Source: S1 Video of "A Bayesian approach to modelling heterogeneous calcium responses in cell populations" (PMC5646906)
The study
The authors image calcium in cultured HEK293T cells stimulated with carbachol, a muscarinic receptor agonist, inside a microfluidics channel, and build a statistical model of the timing of calcium spikes.

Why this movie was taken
It shows the cell population used for the experiment with a step change in agonist. Cells are loaded with the calcium indicator Fluo-5F AM (green, brighter when calcium rises). Alexa Fluor 594 (AF594, red) is in the same solution as the carbachol (100 µM carbachol, 2 nM AF594), so red reports where and when agonist is present. Cells are first in buffer; agonist is delivered at 150 s by shifting the interface between two laminar streams. Single panel, green and red overlaid. The printed number is time in seconds, 0 to 1494; playback is 20 frames/s. The file has 1496 frames. No scale bar in the frames shown.

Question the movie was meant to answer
Does calcium change in the cells during carbachol exposure, and if so when, in which cells, and how do individual cells compare?

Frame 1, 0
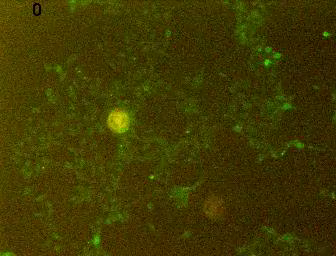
These HEK293T cells are at rest in buffer, with cytosolic calcium low: most are barely distinguishable from background in Fluo-5F, as expected of an indicator whose fairly weak calcium affinity leaves it dim at typical resting levels near 100 nM. From other work, HEK cells carry endogenous muscarinic receptors, mainly M3. Carbachol binding activates Gq and phospholipase C, which makes IP3, and IP3 opens receptors on the endoplasmic reticulum to release stored calcium. Calcium feedback on those receptors, SERCA reuptake, pumps at the plasma membrane and store-operated entry can turn this into repeated spikes rather than one sustained rise. The step to 100 µM carbachol will test whether, when and how similarly individual cells do this.

A few cells, including a small cluster of compact, rounded ones, are already brighter. One frame cannot separate raised calcium from heavier dye loading or poor health. The large round body bright in both channels is probably a dead cell or debris, since healthy cells should exclude AF594. AF594 shows no clear agonist front over the cells; the brighter margin on one side could be the neighbouring stream's edge or uneven illumination, so this serves as the pre-stimulus baseline.

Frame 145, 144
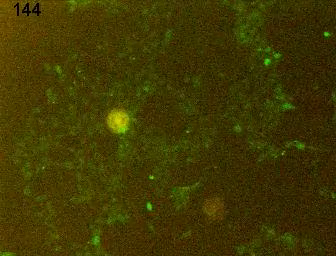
The population stays at rest through the pre-stimulus period: with little IP3 being made, store release presumably stays small and the pumps keep cytosolic calcium low, so Fluo-5F remains dim in almost every cell. This quiet baseline gives later responses something to be measured against.

One small, compact cell below the centre of the field is the clear exception. It raises calcium three times without agonist, starting near 6, 60 and 114 s, so roughly every 54 s. Each rise is fast, then decays over tens of seconds, and the third is still fading at 144 s. The repeated fast rise and slow fall argue against dye loading or a focus shift and suggest spontaneous calcium release or leaky entry, perhaps in a stressed cell. Its neighbours do not follow, so there is no sign of spread between cells.

The initially bright compact cells mostly stay bright, which fits heavy loading or poor health better than spikes. AF594 is just slightly stronger at the far margin by 144 s, probably the agonist stream approaching, but no front has crossed the cells.

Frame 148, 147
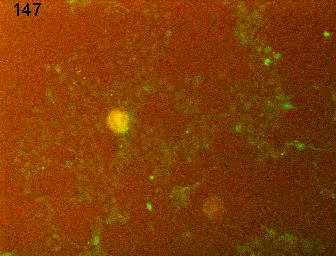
Carbachol is now reaching the cells. AF594, which travels with it, rises across almost the whole field within one 3 s step. It is already near its final level at the upper corner of the margin that brightened first, about two-thirds of the way at the centre, and only about a quarter in the far lower corner. The agonist stream therefore comes from that margin and slightly before the nominal 150 s, and cells on the far lower side are exposed later or to less agonist for now.

The cells have not yet answered: no cell clearly brightens in Fluo-5F, and the compact bright cells stay much as they were. The changed look of many dim cells comes from AF594 overlaid on them, not from calcium. A lag is expected, because receptors must activate Gq and phospholipase C, and IP3 must build up before the endoplasmic reticulum releases calcium. In other cells this takes seconds or longer, depending on dose. One quiet 3 s step is too short to separate an agonist response from a slightly delayed response to the flow switch.

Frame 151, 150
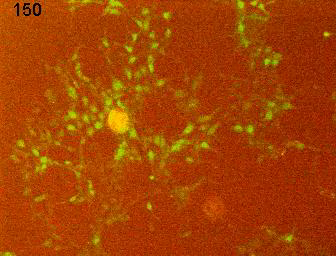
The carbachol response has begun: dozens of cells raise cytosolic calcium within one 3 s step. Fluo-5F brightens sharply in previously dim cells around the large round body, above it and across the centre, and in separate groups on the far side. Receptors, Gq and phospholipase C have probably made enough IP3 to open endoplasmic reticulum channels, whose calcium feedback makes release abrupt, though the indicator cannot separate release from entry.

Separated groups rise together as AF594 fills the field, which suits shared agonist better than a wave passed from cell to cell. Many lower and far-side cells remain dim, some beside responders. Later exposure probably explains part of this, since these regions had the least AF594 one step earlier, but differences in receptor number, IP3 sensitivity or dye loading probably contribute. The already bright compact cells show no comparable rise.

The timing ties the rise closely to agonist arrival, although a buffer-only switch would be needed to exclude a response to the flow change itself.

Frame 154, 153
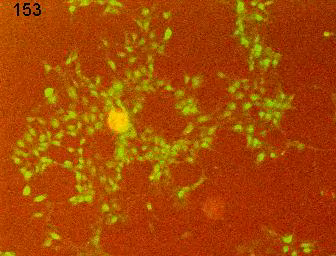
Carbachol has now recruited most of the visible population. Many cells that were barely detectable 3 s ago raise cytosolic calcium, filling in the groups around the large round body, below the centre, and on the far side. The cells probably share the same IP3-driven release but cross its threshold at different times, giving a first-spike spread of at least several seconds.

Later exposure cannot explain all of this spread. Several cells nearest the margin where AF594 is strongest brighten only now, after cells farther away had responded, which points to differences in receptors, IP3 production or store-channel sensitivity. New responders appear in separated groups as well as beside earlier ones, so there is still no clear travelling wave, though local coupling cannot be excluded.

Some first responders, including a few above the round body, are already dimmer. Their calcium may be past its peak as pumps remove it, but later frames must show whether this decline continues. A few faint cells remain unresponsive so far.

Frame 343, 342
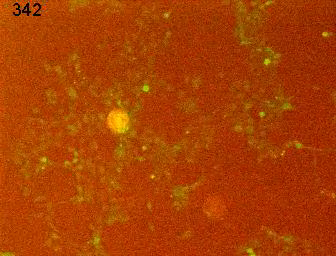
The carbachol response changes from one shared calcium rise into repetitive spiking in most responding cells. The first rise collapses quickly: the average Fluo-5F increase falls to about a quarter of its peak by 165 s although AF594 shows agonist is still present, so washout cannot explain the fall. Partial store depletion, IP3-receptor inactivation and clearance by SERCA and plasma-membrane pumps probably do.

The cells then fire again almost at once. A second, smaller and less aligned volley lifts the population near 171–177 s, typically 18–30 s after each cell's first peak. Later rounds blur together, as expected if cells start in step and then drift apart because each repeats at its own pace.

Those paces differ. A far-side cell fires about every 21 s. One above and right of the round body slows to about 45 s, while two others, one well above the round body and one to its left, fire near 210 s and again only near 285–291 s. Cells close together differ, so timing probably reflects each cell's IP3 level, store refilling and IP3-receptor recovery. The repeated recoveries argue against bleaching or dye loss as the cause of the first dimming.

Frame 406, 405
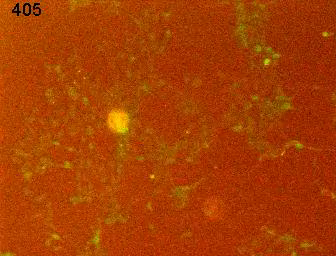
The cells keep firing separate calcium spikes under sustained carbachol, each at its own fairly steady interval. The cell above and right of the round body is bright in Fluo-5F at 342 s, dim by 351 s, bright again at 393 s and dim by 405 s, with no spike between, so about 51 s apart. The cell left of the round body spikes near 351, 372 and 393 s, only 21 s apart, and one farther left and lower fires about every 12–15 s. One agonist exposure therefore drives a roughly fourfold range of rates in cells of the same small field.

The quick fall and longer gap suggest a spike-and-recovery cycle: calcium-triggered release through IP3 receptors, fast clearance, then a wait while receptors recover and stores refill. How long the wait lasts probably depends on each cell's receptor number, IP3 level and refilling.

Several separated cells spike near 393 s. Because they run at different intervals, they should coincide now and then by chance, and no signal is seen passing between them. AF594 persists, so agonist pulsing is an unlikely cause.

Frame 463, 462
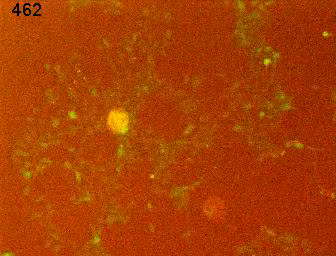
The cells keep firing calcium spikes under sustained carbachol, and their repeat intervals are cell-specific. The cell left of the round body spikes in Fluo-5F at 414, 438 and 462 s, about 24 s apart, while the cell touching the top of the round body brightens at 423 and 453 s, about 30 s apart. The first has slowed slightly from its earlier 21 s, which hints that recovery between spikes is getting longer.

Such close neighbours should see nearly the same agonist, so the difference probably reflects each cell's receptor number, IP3 level, and recovery of stores and IP3 receptors. A large, slow cell at the far-left edge of the lower group jumps by 453 s, about three minutes after its previous spike, and is already fading at 462 s. Abrupt release followed by clearance therefore occurs in rare spikers as well as frequent ones.

Bright cells remain mostly isolated, with no wave visible. The brightest compact far-side cell stays steadily bright, unlike the spiking cells.

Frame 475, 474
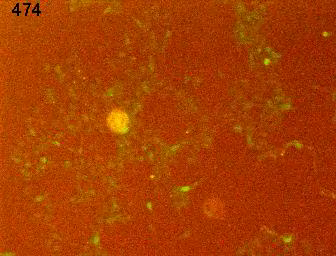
The cells' calcium spikes prove very brief: most stay above half their height for only about 6–9 s. The cell left of the round body, dim at 453 s, is still bright in Fluo-5F at 465 s but gone by 468 s. A cell well above the round body is clearly bright only at 468 s.

Clearance by SERCA and plasma-membrane pumps must be fast, probably helped by calcium closing IP3 receptors. Duration varies, though: the lower far-corner cell builds from about 465 s and stays bright through 474 s.

Some firing is nearly sequential. A small cell below the centre, the one that was already active before agonist, jumps at 468 s and a nearby elongated cell at 471 s, while adjacent cells just above the round body brighten at 468 and 474 s. Local coupling could produce this, but so could chance. The small cell has been repeating about every 30–60 s while the elongated one is far less frequent, other neighbours stay dim, and no wave spreads outward.

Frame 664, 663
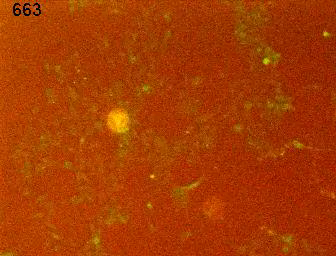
The cells are still firing separate calcium spikes more than eight minutes into carbachol, so receptor signalling has not shut down. Stores must be refilling between spikes, probably through SERCA reuptake supported by store-operated entry. AF594 remains over the cells throughout.

The spikes are becoming rarer. Across the field they fall to about 140 per minute in this period, from roughly 200 per minute between 342 and 462 s. Intervals lengthen in cells that can be followed: the one above and right of the round body fires at 489, 543, 600 and 660 s, now nearly a minute apart, and the one left of it stretches from 27 s to over 30 s. In the left-hand group, one fast cell keeps firing about every 20–25 s. Other cells are far slower: a large one beyond the upper left of the round body fires once here, near 531 s, and two far-side cells once, near 600 s.

Few cells are bright at 663 s mainly because most are between brief spikes. The slower pace itself is probably cellular, through weaker store refilling or receptor desensitisation.

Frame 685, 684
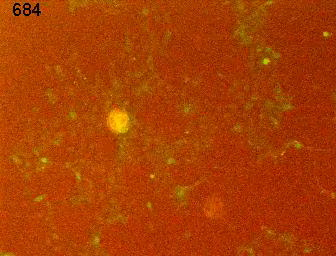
The cells still produce abrupt calcium release followed by slower clearance. One cell, between the round body and the elongated cell below centre, is dim in Fluo-5F at 666 s, near its brightest at 669 s, then fades steadily but remains visible at 684 s. This asymmetry fits regenerative opening of IP3 receptors, then SERCA and plasma-membrane pumps removing calcium. With about 14 s above half height, against about 7 s for a typical spike, this cell may clear calcium more slowly or sustain release or entry for longer. A fainter neighbour brightens with it at 669 s but is dim by 675 s; no wider spread follows.

The left-hand cells, dim at 663 s, are bright again. The cell left of the round body peaks at 681 s, 36 s after its last spike, and a fast cell lower in the group peaks at 684 s, 27 s after its last. The dim moment at 663 s therefore fell between the spikes of cells that run on their own cycles; it was not a shared pause or a shutdown of the group.

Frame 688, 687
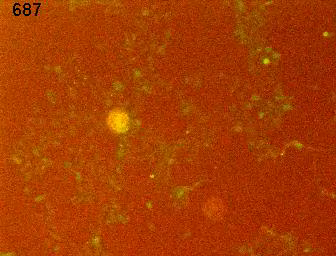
The cells keep handing activity from one to another as individual spikes end and others begin, while AF594 shows carbachol still present. Just above the round body, two cells that were dim in Fluo-5F 3 s ago are now bright, and two separated far-side cells also brighten, so IP3 receptors in these cells have probably just opened in bulk.

Over the same step, other cells clear their calcium. The cell left of the round body, already fading at 684 s, is gone, and the brightest cell of the lower-left group drops sharply, while another there fades only slightly. The slow-decaying cell above the elongated one is now nearly at background, putting its fall at about 15–18 s, so its longer signal was a slow spike rather than a lasting plateau.

The paired rise above the round body could reflect local coupling, but with distant cells firing in the same step, chance is equally plausible.

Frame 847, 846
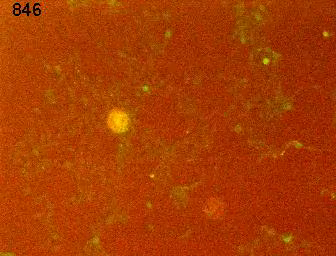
The cells still fire isolated calcium spikes more than 11 minutes into carbachol, and the whole population has slowed further, to about 105 spikes per minute. Several cells show why: their intervals have lengthened. The cell left of the round body now takes 35–40 s between spikes, compared with 21–24 s earlier. Rare spikers wait minutes: a large cell above and left of the round body fires near 741 s, 210 s after its previous spike, and one at the far-left edge of the lower group near 762 s, more than five minutes after its last. By contrast, the cell above and right of the round body repeats at 702, 750, 804 and about 849 s.

The late spikes remain strong, so stores in these cells still hold enough calcium for regenerative release, and dye loss cannot be the main reason for the quieter field. Slower refilling, lower IP3 or receptor desensitisation could lengthen the wait without shrinking the spike; Fluo-5F does not distinguish them. A cell beside the elongated one below centre brightens at 687 s and again at 765 s without its neighbours clearly following, so timing remains cell-specific.

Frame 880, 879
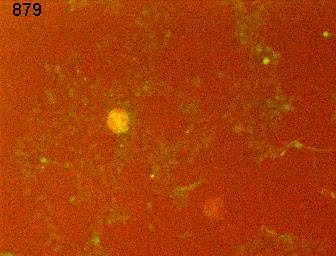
The cells are still firing brief calcium spikes 12 minutes into carbachol, though at only about 75 per minute across the field, less than a quarter of the rate in the first minutes. A cell well above the round body is faint in Fluo-5F at 846 s, very bright by 849–852 s, fading by 858 s and nearly at background by 861 s, its first large spike for almost four minutes. This again fits abrupt IP3-receptor opening followed by clearance.

A fast cell in the left-hand group is bright at 852 s, dim between and bright again at 879 s, 27 s apart. Its stores and IP3 receptors can therefore still recover quickly this late, while other cells need minutes.

After a quiet moment at 867 s, separated cells fire together at 873 s, including ones left of and touching the round body. Each is on its own schedule, 42 s and 36 s after its previous spike, so the coincidence needs no shared trigger. Just below the round body, one cell brightens at 852 s and adjacent signal by 861 s, but no front connects these to other cells. AF594 persists, so agonist interruption is an unlikely cause of the quiet moment.

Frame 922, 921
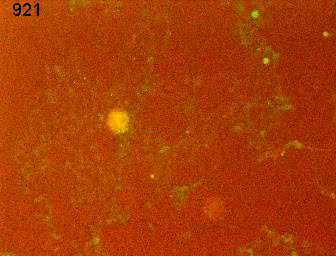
The cells still release calcium one at a time, more than 12 minutes into carbachol, and the spikes differ in how long they last. The cell above and right of the round body, which fired near 849 s, is strongly bright in Fluo-5F at 906 s but dim at 900 and 915 s. By contrast, a small cell below the centre brightens by 885 s, stays up at 894 s and fades through 900 to 906 s. A far-side cell above the steady compact one is dim at 906 s, bright by 915 s and still bright at 921 s, its first large spike for about five minutes. Differences in pump activity, IP3-receptor closing or calcium entry probably set how long each signal lasts.

The left-hand cell seen at 879 s is dim by 885 s but spikes again at 903 s, keeping its interval near 25 s, so frequent and rare spikers continue side by side. Lower far-corner cells begin to brighten at 921 s; one of them last fired near 891 s. AF594 persists, so this remains sparse, cell-specific firing under continuous agonist.

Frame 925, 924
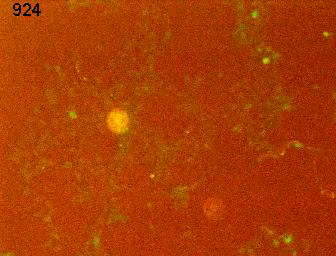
A cell left of the round body now fires a new calcium spike: it was at background in Fluo-5F at 921 s and is clearly bright 3 s later. It is probably the cell that spiked repeatedly from 414 s, so its stores and IP3 receptors still support bulk release after nearly 13 minutes of carbachol. Its neighbours stay dim, as expected if each cell reaches release threshold on its own.

The lower far-corner cells, bright together at 921 s, now diverge. One brightens further while two nearby ones fade almost to background. They therefore do not share one calcium time course, which weakens the case for tight coupling, although a weak trigger passed between them could still be followed by different clearance rates.

The small cell just below and to the right of the round body also loses its signal, whereas the far-side cell that rose by 915 s remains bright, extending its spike to at least 9 s. AF594 is unchanged.

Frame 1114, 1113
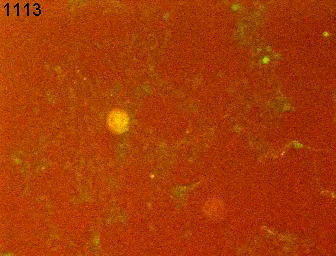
Individual cells still release calcium on their own schedules 16 minutes into carbachol, though few are active at any moment. The cell above and right of the round body, which fired near 849 and 906 s, spikes again at 954, 1017 and 1080 s. This is a genuine repeat of about a minute, with no spikes hidden between. The cell left of the round body, bright at 924 s, fires at 969, 1032 and 1098 s, so its interval has stretched to about 65 s from 21–24 s early in the response.

A faster left-hand cell still repeats every 21–30 s, whereas one well above the round body fires only once here, very brightly near 1086 s, so its store can still support a large release. A lower-left cell also rises once, near 1017 s.

The near-silent field at 987 s and weak signals at 1113 s fit the low overall rate, now about 70 spikes per minute. Agonist loss is not the reason, because AF594 persists. Longer recovery through slower store refilling or receptor desensitisation is likely; in other HEK-cell recordings intervals also lengthen after stimulation starts, and a model attributes this to cumulative store depletion (PMC10754692).

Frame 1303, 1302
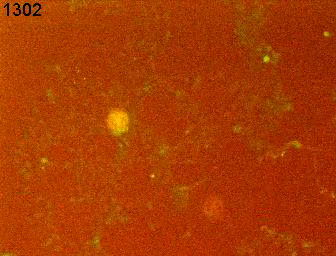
The cells release calcium sparsely 19 minutes into carbachol, but their individual spikes are often still strong. The cell above and right of the round body keeps its roughly one-minute cycle, spiking at 1152, 1212 and 1275 s. The cell left of it fires at 1155 and 1221 s. Rare spikers also discharge fully: the cell at the far-left edge near 1215 s, and the cell well above the round body and the large one to its left near 1287–1290 s, all with signals close to their earlier peaks.

Weaker or briefer events continue too. The cell just below the round body brightens in Fluo-5F at 1176 s, a far-side cell above the steady compact one rises modestly at 1209 s, a lower far-corner cell is bright near 1239–1242 s, and the fast left-hand cell fires again at 1302 s.

The field-wide rate, about 60 spikes per minute, is only slightly below the preceding three minutes, so the slowing appears to be levelling off. The cells seem to wait longer between releases without losing the ability to make a full one. In some cells spikes have become smaller, perhaps from less-filled stores, with gradual Fluo-5F loss or bleaching contributing. AF594 remains, so agonist withdrawal is unlikely.

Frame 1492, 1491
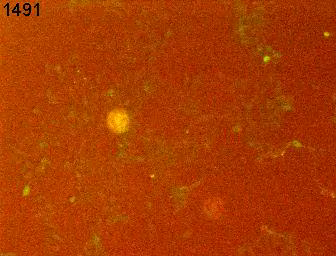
Single cells are still firing calcium spikes after more than 22 minutes of carbachol. The cell above and right of the round body is strongly bright in Fluo-5F at 1335 s and again at 1383 and 1440 s, so its cycle of roughly a minute has persisted. The cell left of it fires at 1308, 1359 and 1425 s. A far-edge cell spikes at 1335 s, a far-side cell at 1377 s after several minutes of quiet, and the cell well above the round body at 1443 s. These releases argue against general dye loss or exhausted stores, at least in these cells.

The elongated cell below the centre brightens at 1365 s, and a lower-left cell is bright at 1491 s after being dim at 1461 s, with only a weak rise in a separate cell nearby. The compact far-side cell stays bright throughout, unlike the spiking cells.

With AF594 still present, the shared first response has given way to about 60 spikes per minute across the field, roughly a fifth of the early rate. Each persisting cell seems to run a recovery cycle at its own pace. Fairly regular repeats suggest that slow recovery of IP3 receptors or stores largely sets the wait, with chance channel opening adding variation.

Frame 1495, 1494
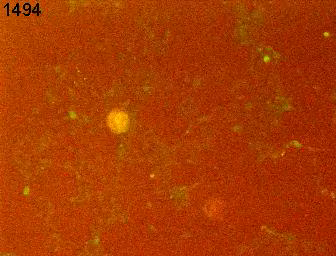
A cell left of the round body starts one more calcium spike as the movie ends: it is near background in Fluo-5F at 1491 s and distinctly brighter 3 s later. It is the repeat spiker followed since the first response, and its previous spike was near 1425 s, so this one comes after an interval of nearly 70 s, about three times longer than early on. Its stores and IP3 receptors still support abrupt release after more than 22 minutes of carbachol. Its peak and decay fall beyond the recording.

Other cells are clearing calcium over the same step. The faint signal in the left-hand group sinks to near background, while the lower-left cell, already past its peak, dims slightly but stays bright. Rises and falls side by side, with AF594 steady, fit separate release and recovery cycles in each cell rather than a shared signal. The steady compact far-side cell again does not change.

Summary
HEK293T cells turn a steady agonist signal into trains of individually paced calcium spikes. In other work, carbachol acts through muscarinic receptors, Gq and phospholipase C to make IP3, which opens endoplasmic reticulum channels. Calcium feedback makes release abrupt, and pumps then clear it. Only Fluo-5F and AF594 are visible here, so these steps are inferred.

Almost all cells stayed quiet in buffer; one small cell fired three times unprompted. AF594 arrived by 147 s, dozens of cells raised calcium at 150 s, and most had responded by 153–156 s. The shared rise fell to about a quarter by 165 s although agonist remained. A second, looser volley followed at about 171–177 s, and cells then drifted out of step.

Spikes lasted about 7 s at half height. Many cells repeated at fairly regular, cell-specific intervals that lengthened with time. Across the field, spiking fell from about 325 per minute at 200–342 s to about 60 per minute after 1300 s, with AF594 steady.

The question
Yes, calcium changes during carbachol. About 200 tracked cells showed the first rise, mostly at 150–156 s against the quiet baseline. Cells differ in first-response time, spike duration and above all repeat interval. At 342–405 s, three cells in the same field fired about every 12–15, 21 and 51 s, while others waited minutes.

Individual cells are more regular than scattered brightening suggests. In 86 persistently spiking cells, successive intervals varied far less than random timing would give, and every one of these cells slowed, with the median interval rising from about 27 to over 100 s.

There is no buffer-only switch, so agonist dependence is strongly supported, not proven. The brightest spikes approach the display ceiling, so their heights compare poorly.

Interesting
1. Arrival time only partly sets response order. Cells reached first by AF594 tended to respond earlier, but even they spread over about 5 s. Receptor number or IP3 sensitivity may differ. Fairly sure; test with caged IP3 and receptor staining in the same cells.

2. Each cell behaves like its own slowing clock. The cell left of the round body stretched from about 21 to nearly 70 s between spikes, yet its spikes kept nearly the same height. In other HEK-cell recordings intervals also lengthen after stimulation starts, which a model attributes to cumulative store depletion (PMC10754692); prolonged carbachol can also desensitise receptors (PMC12373179). Sure of the slowing, unsure of the cause; test with a store-calcium sensor, blockers of store-operated entry, and a desensitisation-resistant receptor.

3. The rate falls both because intervals lengthen and because cells drop out: about 200 cells spiked at least once at 200–400 s, against about 110 at 1000–1200 s. Dimming indicator hides some small spikes but cannot explain a fivefold fall. A ratiometric indicator would settle which dropouts are real.

4. Neighbours show little sign of driving each other. Later spikes coincide only slightly more in touching cells than in distant ones, an excess that overlapping light could produce. Fairly sure for the late spikes; test with a gap-junction blocker or by stimulating one cell.

